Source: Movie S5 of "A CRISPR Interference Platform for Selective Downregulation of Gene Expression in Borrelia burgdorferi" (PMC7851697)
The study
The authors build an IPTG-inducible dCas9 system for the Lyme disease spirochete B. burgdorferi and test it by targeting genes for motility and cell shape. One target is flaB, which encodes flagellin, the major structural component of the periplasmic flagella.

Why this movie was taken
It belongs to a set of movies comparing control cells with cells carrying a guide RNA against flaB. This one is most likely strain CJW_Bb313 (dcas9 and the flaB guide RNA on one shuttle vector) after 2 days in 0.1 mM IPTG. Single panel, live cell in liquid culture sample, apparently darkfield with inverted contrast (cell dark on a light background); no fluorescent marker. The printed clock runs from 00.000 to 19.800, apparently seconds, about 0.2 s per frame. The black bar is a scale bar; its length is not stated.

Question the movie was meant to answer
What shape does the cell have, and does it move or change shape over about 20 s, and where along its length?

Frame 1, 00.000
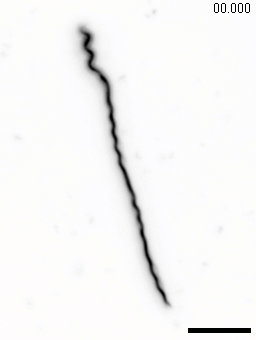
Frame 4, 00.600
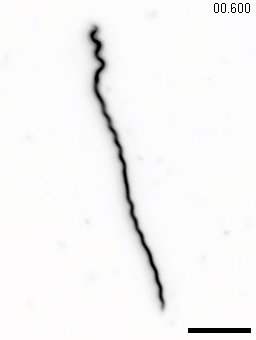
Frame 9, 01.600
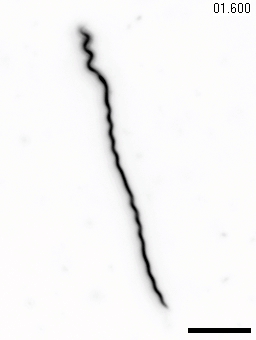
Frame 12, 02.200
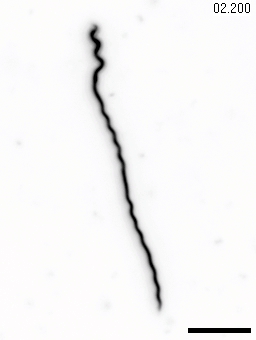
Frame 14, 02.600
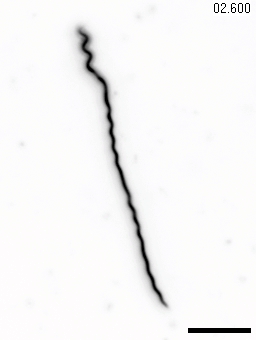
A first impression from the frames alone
The two mirror poses are unequal: the cell spends most of its time in one, and all the long holds and clear creep occur there. Seen: from the flip times in the notes, the first-frame pose occupies roughly two thirds of the movie. It includes the stay from about 3.6 to 8.8 s. The mirrored pose lasts about 0.4 to 1.2 s each time. Slow creep, with ripples sliding, midcell curve straightening and bend flattening, is clear in the favoured pose and slight in the other. Inference: a flat wave lying on an ideal surface should have two equivalent faces. The bias suggests a one-sided contact, a cell curved out of plane, or steady torque acting on an uneven barrier. Unequal dwell is a quantitative signature not drawn out in the notes, and it could separate a surface hold from motor bursts, which should not depend on pose.

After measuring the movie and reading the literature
One long pause explains most of the imbalance
One Lyme spirochete with depleted flagellin rolls about its long axis in jumps between two near-mirror poses, and its excess time in one pose comes mostly from one 6-second slow stretch, so 20 seconds of one cell do not show whether it truly prefers a pose.

What cannot be tested comes first: surface contact and motor torque are invisible here, and the pose bias rests on 1 cell for 20 s.

The cell (flagellin-depleted B. burgdorferi; 200 ms exposures) has a planar coil at one end and a shallow ripple along the rest. It flips between two near-mirror poses. Sixty-one frames show the first pose, 23 the mirror and 16 are blends, as expected if flips fall inside an exposure. The first pose takes 13.9 of 20.0 s, so 'two thirds' is right.

The excess is local in time. The first pose has 46% of frames 1-19, 94% of 20-61 and 54% of 62-100. One dwell of 6.2 s carries most of it. Without that dwell the share is 55%, and bounded means are 0.86 s (n=7) and 0.68 s (n=9), p=0.30. With all dwells p is 0.15-0.29, and the favoured pose is longer in 6 of 8 pairs. These tests are weak: a twofold difference would be found about 69% of the time. A preference is thus neither shown nor excluded.

The motion is mostly one-way rolling, about nine turns. Coil amplitude follows the body's ripple phase as a cosine (R2 0.975), though most points in the hold lie off the curve. Creep occurs in both poses, at about 0.27 and 0.16 turn/s, so it is reduced in the mirror pose, not absent, and it is slowest in the hold (0.06). The hold was not a fixed pose: the cell rolled about 0.3 turn further, until the coil was nearly edge-on, then apparently slipped back.

Several measurements count against a mere chance episode. Both back-steps and both longest dwells are in the favoured pose (2 of 2); roll advance per dwell is larger there (p=0.015); the poses are about 0.4 turn apart; and the mirror dwell inside the episode was ordinary (0.52 s). An uneven barrier stays possible. Adhesion, torque loss and a tilted barrier are not separated by one event.

Of four other testable cells, one (S4) rolls without half-turn jumps but pauses three times, and three (S6, S7) do not roll. Two-pose stepping was seen in 1 of 5 cells.

The paper calls the motion twitching; Fig 4, Figs S5 and S6 and the legends give no roll angles or dwells. Body rolling by periplasmic flagella, and surface crawling by rolling in Leptospira, are known. What remains is a description of stepwise rolling in one cell.

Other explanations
1. Stable inequality of the two faces (one-sided contact, out-of-plane curvature, tilted barrier): FOR, 2 of 2 back-steps and both longest dwells in A, larger A advance (p=0.015), spacing not 0.5, fair trimmed means 0.86 vs 0.62 s; AGAINST, p=0.15-0.30 for dwell, A share 46% and 54% outside f20-61. About 35%; it can coexist with an episode.
2. Torque slow-down independent of pose: FOR, 0.06 turn/s in the hold; S4 pauses at three unlike phases (0.05, 0.65, 0.42). AGAINST, near edge-on stay then backward slip; ordinary B dwell within the episode. About 35% as cause of the hold.
3. Transient adhesion then release: FOR, slip within one exposure; AGAINST, no contact marker. About 35%; untested.
4. Forward passage (+0.7 turn) at f45 in place of a back-slip: B weight 0.05 is against it, but passage without a stop would leave little trace. About 20%.
5. Artefact (duplicates, splice, drift): no duplicate frames (minimum difference 1.03 grey levels). Below 3%.

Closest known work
PMC7851697 (source, opened in passages and figures): same movie, called twitching; no roll or dwell analysis. Nearest principle: PMC7225975 (review, passages opened): periplasmic flagella roll or undulate the spirochete body. PMC8837006 (review, passages opened): Leptospira crawls on surfaces by rotating its cylinder, with adhesive mobile outer-membrane components; same idea of rolling at a surface, other genus, no pose comparison. PMC10802407 (preprint, passages opened): B. burgdorferi flgV mutant with fewer, shorter filaments; no roll steps in passages read. PMC2237901 (passages opened): tethered B. burgdorferi going back and forth with stays at each end; translation, not roll. Left as new: only the measured stepwise roll of one cell. Searches for bistable or stick-slip rolling found no match, in open papers only.

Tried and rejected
My earlier statement that totals are equal without the hold compared 7 A with 9 B dwells; with the two cut A dwells the share is 55%, so it is withdrawn. The hold as a 0.5% outlier assumes exponential dwells and was chosen after seeing it. Synchrony of flips along the cell: mean differences are 0.04 s or less, but single mid-segment weights scatter 0.03-1.00 and the kink segment differs by 0.019 +/- 0.003 s, so no claim on where flips begin. S4 is not simply smooth: it pauses. Also: whole-image correlation (confounded by shape change); Fourier phase of the coil (failed at the tip); circle-centring to explain pose spacing (spacing remained).

